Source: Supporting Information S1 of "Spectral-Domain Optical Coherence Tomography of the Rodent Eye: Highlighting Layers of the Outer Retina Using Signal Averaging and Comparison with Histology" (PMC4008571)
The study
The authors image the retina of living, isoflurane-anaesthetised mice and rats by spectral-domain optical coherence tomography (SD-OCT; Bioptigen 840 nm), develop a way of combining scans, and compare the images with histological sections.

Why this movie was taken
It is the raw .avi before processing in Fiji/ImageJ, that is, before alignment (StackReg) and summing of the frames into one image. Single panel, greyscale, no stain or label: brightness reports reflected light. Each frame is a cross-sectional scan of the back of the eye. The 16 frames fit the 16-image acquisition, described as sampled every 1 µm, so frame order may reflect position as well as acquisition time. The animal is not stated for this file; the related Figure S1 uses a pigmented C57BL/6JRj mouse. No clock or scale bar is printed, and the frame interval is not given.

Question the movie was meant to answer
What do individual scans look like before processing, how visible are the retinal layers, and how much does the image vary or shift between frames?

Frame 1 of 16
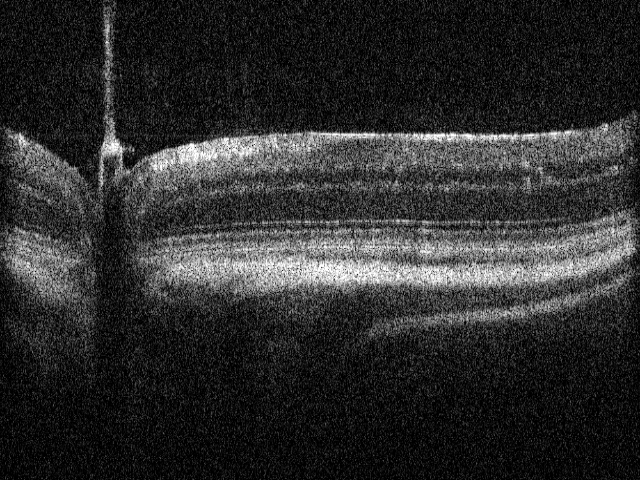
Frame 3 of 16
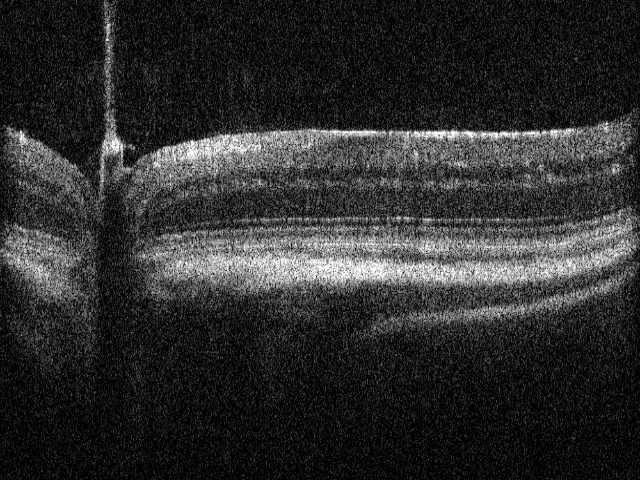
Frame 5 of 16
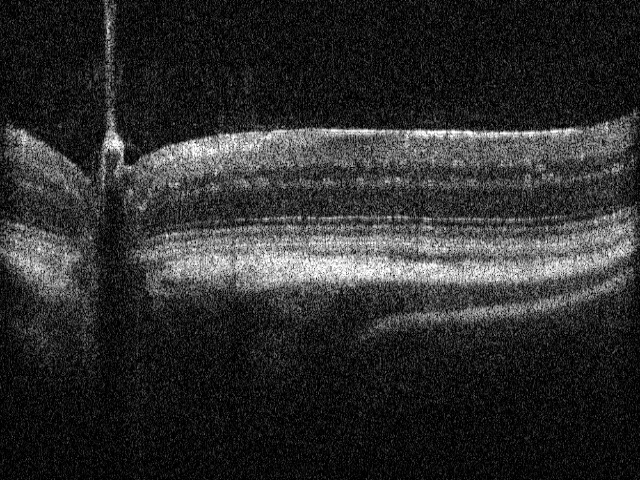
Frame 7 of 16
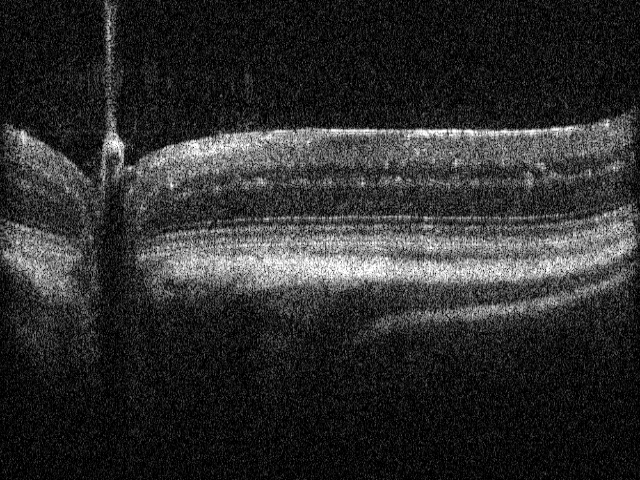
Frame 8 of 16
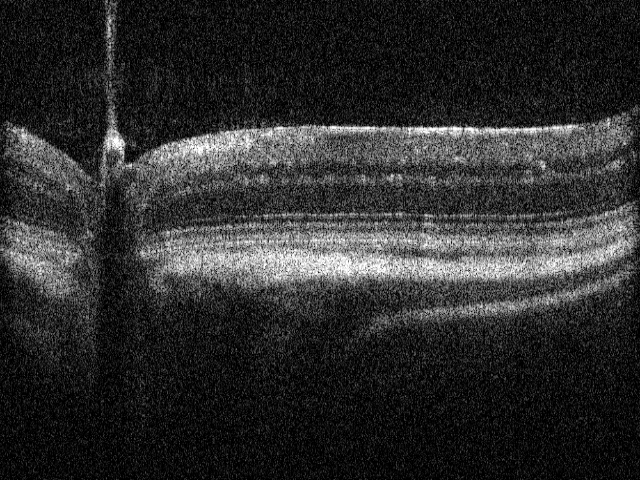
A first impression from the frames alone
Persistent stalk from the disc, with a capped, two-limbed base around a dark core. A straight reflective stalk runs from the disc to the vitreous edge of the scan in every frame. Its bright base splits into two limbs that enter the nerve head on either side of a dark core, and the core persists while stalk width and brightness change. A hyaloid artery remnant is the likeliest identity. The limbs could be a vessel wall or a Bergmeister-type glial sheath. The core could be a lumen, or shadow from the bright cap. The background does not mention this structure.

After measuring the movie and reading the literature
Eye-stalk remnant may sit on a flowing vessel
In one rodent eye, a thin strand on the optic disc looks like a leftover of the fetal hyaloid artery, and the hole at its base is probably a blood-filled vessel rather than just a shadow, because its fine speckle changes between scans while the strand and the hole's walls stay stable; real flow measurements were not available.

The fetal eye is fed by a hyaloid artery running from the optic disc to the lens; in rodents it normally regresses after birth. The first reader saw a bright stalk on the disc, with two limbs around a dark core, and left open whether the core was a lumen or a shadow.

The tests that would settle this, repeated scans at one position, a dense volume, dye or histology, cannot be run here. Everything below comes from one scan of one eye.

The observation holds: stalk, cap, limbs and core are present in 16 of 16 frames. Width and brightness changes fall around a breathing movement of about 17 pixels and need no biological cause.

In brightness alone the core is ambiguous. It lies beneath the cap and the deep shadow is as wide as the cap, as a shadow should be; yet its signal is two to three times that of vitreous and rises again below. I therefore used the frames as a crude motion test. Static tissue keeps part of its speckle between frames; moving blood does not. Across nine quiet pairs the stalk and limbs keep theirs (0.48-0.54), while the lower cap and core are at noise level (-0.01 and 0.03), below stalk and both limbs in 9 of 9 pairs; over all pairs, 13 and 14 of 15. Matched static retina gives 0.15. The loss begins within the brightest cap pixels, so low signal is not the reason.

Some results go the other way. Core correlation reaches 0.41 in pair 9-10, and in pair 8-9 the lower cap exceeds the stalk. Allowing small shifts narrows the contrast. Bright tissue right of the disc also loses speckle, and may be vessel or nerve fibres. Multiple scattering does the same, so the lumen's lower edge is undefined.

I judge a blood-filled vessel beneath a hyaloid remnant most likely (0.7), with the limbs as vessel walls. Stable and unstable speckle are seen; flow is inferred; artery, vein and glial contribution are untested.

There is no independent replicate: movie S2 is the same data. Unlabelled stalks appear in Figs 1A, 4 and S3, the clear loop only here. Fig. S1 is this dataset and leaves the structure unlabelled; the passages read do not discuss it.

Rodent hyaloid remnants and their loss of flow are documented, and a human case had flow in the papilla but none confirmed in the strand. Only the cross-sectional arrangement in one mouse eye remains as new: a new case of a known kind.

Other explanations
1. Core is only the cap's shadow (~0.15). For: deep-shadow width follows cap width (r=0.81); the core lies under the cap with limbs at its edges. Against: signal rises again below the core; speckle is lost within the bright cap itself; the limbs have dark space on their outer sides. The cap or vessel's shadow does explain the dark column below row ~190.
2. Avascular glial sheath (Bergmeister type) or bridge over a near-empty cup (~0.12). For: stable rim; human papillae can cap the cup over an empty space. Against: core is 2-3x vitreous signal. The rim may contain glia; untested.
3. Speckle loss not due to blood, from multiple scattering or tissue that changes quickly with position (~0.15, overlaps 1 and 2). For: right peripapillary bands. Against: limbs and stalk under the same motion stay correlated; retina beneath the bright inner surface stays at 0.27-0.33.
4. Flow through the stalk (~0.1). Against: stalk speckle persists at lag 3 (~0.3). Slow or intermittent flow not excluded.
5. Optical artefact or needle track (<0.03 each): side spurs, tapering into tissue, similar curved stalk in Fig. S3; no injection of this eye is mentioned.

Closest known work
Nearest: PMC6610942 (opened), a human persistent hyaloid artery with Bergmeister papilla: OCT angiography found flow in the papilla and could not confirm it in the artery. Same: flow-type signal at the base, none shown in the strand. Differs: human with haemorrhage, true angiography, a hyporeflective tube rather than a bright strand.
PMC6853881 (opened): OCT/OCTA of mouse hyaloid regression P14-P28; some vessels functional in wild type at P28; vessels that lose flow before disappearing in rd10. Same: remnants without flow by speckle variance. Differs: younger mice, vessel density.
PMC7393149 (opened): rat hyaloid regression by OCTA. PMC12582522 (opened): P14 mouse OCT of hyaloid artery and remnants. PMC10965906 (opened): human Bergmeister papillae capping the cup, described as avascular. PMC9391339 (opened): human remnants with OCTA flow. PMC13458020 (opened): human remnants pulling on the disc. PMC3695045 (opened): C57BL/6 Bioptigen norms; no hyaloid hit in the search words.
LEFT AS NEW: only the cross-sectional detail in one mouse eye, a stable arch over a decorrelated interior under a stable strand.

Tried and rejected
First speckle test with simple high-pass filtering was confounded by edges and brightness; replaced by intensity-normalised correlation with size- and brightness-matched retina and noise. Core brightness against cap brightness (r=-0.36, n=16) is inconclusive. The right peripapillary bands and choroid were considered as flow controls and rejected: they lose speckle too, but are not independently known to be flowing in these pixels. Movie S2 rejected as a replicate. Stalk sway: sideways offsets within ~1 px; the 6 px cap offset at frame 12 fits within-frame breathing motion. Searches for adult-mouse remnants or disc-vessel anatomy gave no direct match in open papers.

